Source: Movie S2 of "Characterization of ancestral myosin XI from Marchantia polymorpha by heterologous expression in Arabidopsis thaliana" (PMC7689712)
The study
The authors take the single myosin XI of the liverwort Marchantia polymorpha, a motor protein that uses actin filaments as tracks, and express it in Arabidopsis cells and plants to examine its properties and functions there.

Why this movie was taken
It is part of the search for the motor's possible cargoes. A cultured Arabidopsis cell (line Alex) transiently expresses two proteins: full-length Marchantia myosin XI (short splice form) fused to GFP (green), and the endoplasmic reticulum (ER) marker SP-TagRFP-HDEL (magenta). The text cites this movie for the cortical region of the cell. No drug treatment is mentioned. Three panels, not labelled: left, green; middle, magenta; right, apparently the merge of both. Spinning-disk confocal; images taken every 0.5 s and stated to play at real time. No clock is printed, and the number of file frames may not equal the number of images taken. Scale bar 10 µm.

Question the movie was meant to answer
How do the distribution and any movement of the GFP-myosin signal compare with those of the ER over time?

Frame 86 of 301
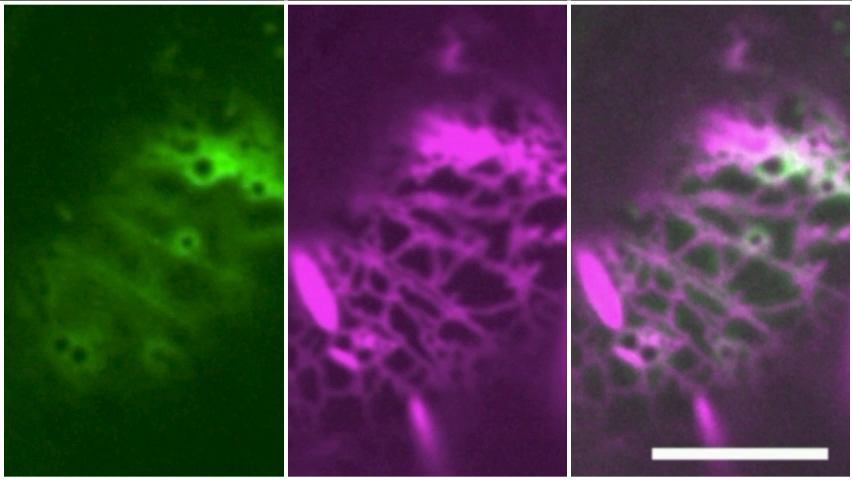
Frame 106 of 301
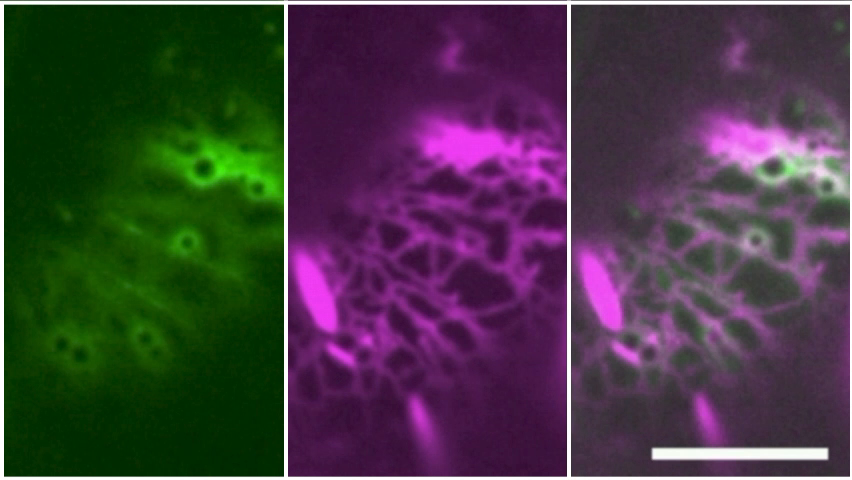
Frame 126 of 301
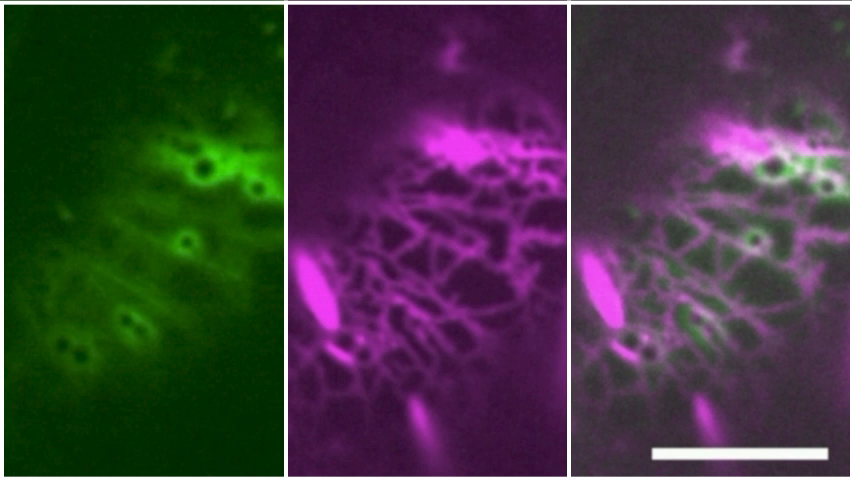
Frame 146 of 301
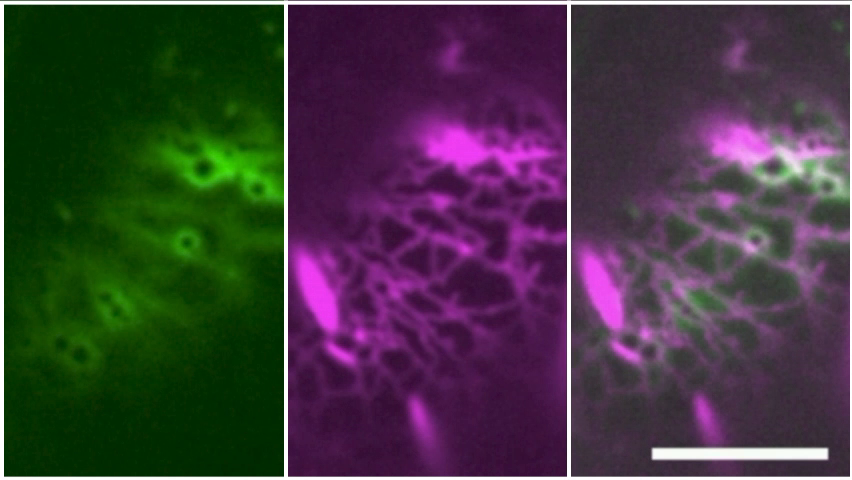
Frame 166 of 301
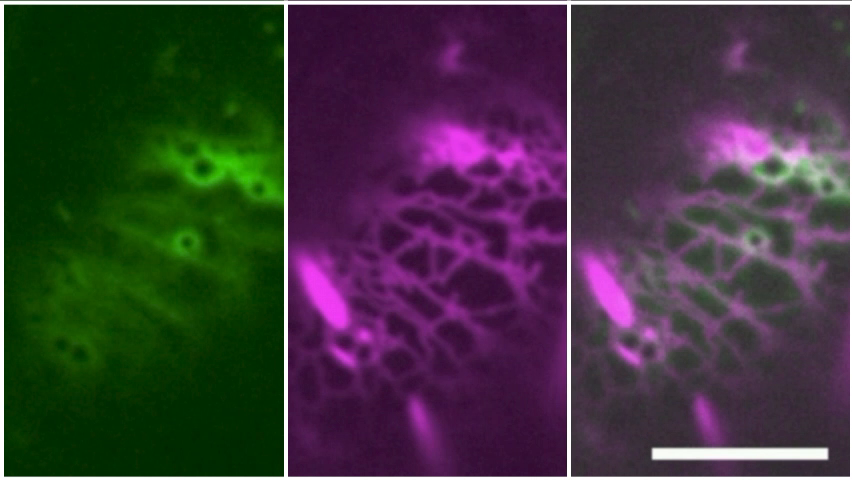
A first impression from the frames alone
The GFP-myosin rim on a stationary organelle resists the fading seen elsewhere and varies independently of its ER loop. Seen: the organelle stays put and its rim and nearby cytoplasm keep roughly constant brightness, while the GFP haze elsewhere falls by about half (notes). Its ER loop thins, thickens and opens repeatedly without matching rim changes. Inference: bleached motor may be replaced locally, or motor may be gathering on a tethered organelle. A motor-rich organelle that does not move would suggest anchoring, opposing forces or inactive bound motor. A focus tilt or thickening cytoplasm could also explain the constant brightness, because the surrounding cytoplasm holds up too.

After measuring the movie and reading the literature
Steady organelle rim matches its steady surroundings
In one plant cell carrying a fluorescent liverwort motor, the bright ring around one stationary organelle keeps its brightness for 10 seconds while most of the cell fades, but so does a patch of ordinary cytoplasm about 4 micrometres across, so there is no sign that the ring itself holds or replaces motor in a special way.

What could not be tested comes first: the movie has no z-stack, no cytosolic reference and no local photobleaching, so the cause of the steady brightness is open. It is also one organelle in one cell.

The reader saw an isolated organelle whose rim of GFP-myosin stays bright while the cell dims, and suggested that motor is replaced or gathered there. The brightness is real. Over 10 s and 21 distinct images the organelle stays within about a pixel, and its rim ends at 0.99 of its early level, while 6 of 6 other regions end at 0.44-0.77.

But the rim is not special within its neighbourhood. Cytoplasm well outside the organelle keeps 0.95, and rim-to-surround contrast stays at 2.3-2.4. Retention then declines outward to 0.44. Dividing the cell into tiles, the 6 near the organelle keep 0.93 on average and none of the 45 others reaches 0.9. So a patch about 4 um across is unusual, and the rim follows it. The 4 other rims measured fade, each within 0.07 of its own surroundings.

The pattern is shared with the luminal ER marker: tile by tile, green and ER retention agree (rho 0.62-0.71). That argues against a motor-specific cause and for a change in how much cytoplasm lies in the optical section. Against this, the ER patch is weaker when counted from the first images (0.67 near, 0.48 far), and sharpness does not follow retention (all p > 0.14). The central hole does deepen (0.62 to 0.48) while 2 of 4 others become shallower. Focus is thus possible but unproven; local thickness or inflow of cytoplasm is about as likely, and puncta do pass beside the ring.

The claimed independence from the ER loop is weak. Rim and loop do not correlate after detrending (r = 0.11, p = 0.62), but the rim varies only 2%, and ordinary places show medians of just 0.10-0.26.

None of 3 other GFP-myosin movies offers a comparable ring; in them 11-32% of the area keeps at least 0.94 of its brightness.

The paper describes diffuse cytosolic GFP and no Golgi or peroxisome co-localisation; Fig 4 has no evident ring, and Fig 5a shows dark holes in diffuse tail signal. Cytosol around an excluded organelle may suffice for the bright rim. The nearest paper opened places full-length XI-K mainly on motile vesicles. Nothing measured requires anchoring, opposing forces or inactive bound motor; nothing new is established.

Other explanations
1. Streaming resupplies the patch with unbleached GFP-myosin. For: puncta pass on a strand beside the ring; green holds better than ER from image 1 (24-36 px: 0.96 vs 0.57). Against: ER agrees from image 5 on; ER bleaches faster in general, most in the first images. About 15%.
2. Motor held or exchanged selectively on the organelle. For: rim/surround 2.4, above 1.4-1.6 at the top-right hole; only 1 of 5 rims stays level. Against: its surround holds equally; cytosol around a bulge in thin cytoplasm gives the same contrast; no cytosolic reference. About 5%.
3. Uneven illumination or bleaching. Against: the steep change over about 6 um is too local for a spinning-disk field (inference). About 3%.
4. Display saturation. Against: rim peaks near 138 of 255; no ER saturation at centre. About 2%.

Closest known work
Nearest opened: PMC3432474 (Peremyslov 2012): full-length XI-K:YFP mainly on small motile vesicles, little on Golgi, partial ER overlap, FRAP at root-hair tips. Same kind of probe; it does not, in passages read, follow a stationary ringed organelle. PMC7689712 (source, opened): diffuse cytosolic GFP-Mp myosin XI. PMC4033215 (opened): persistent ER regions and possible anchor sites with myosin tails. PMC13680970 (opened): engineered myosin recruitment speeds organelles, anchoring slows them. PMC1802837 (opened; passages found were uninformative): tail fusions on mobile organelles. PMC8514473 (search abstract only). Left as new: nothing established.

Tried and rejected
Simple planar focus tilt: rejected (R2 0.03-0.04). Sharpness as a predictor of retention: no correlation over 51 tiles, so my earlier reading of sharper centre and blurrier lower left, from five hand-picked windows (where upper left also sharpened while fading), is withdrawn as evidence. Green footprint shrank 36%, but fading alone would do that. First hole search used a wrong window (replaced by 15). Tracking the moving lower organelle failed and was not used. Eight-sector rim versus ER correlations: -0.02 to 0.34. The ER-hole search hit its window edge, so ER values use the green centre.

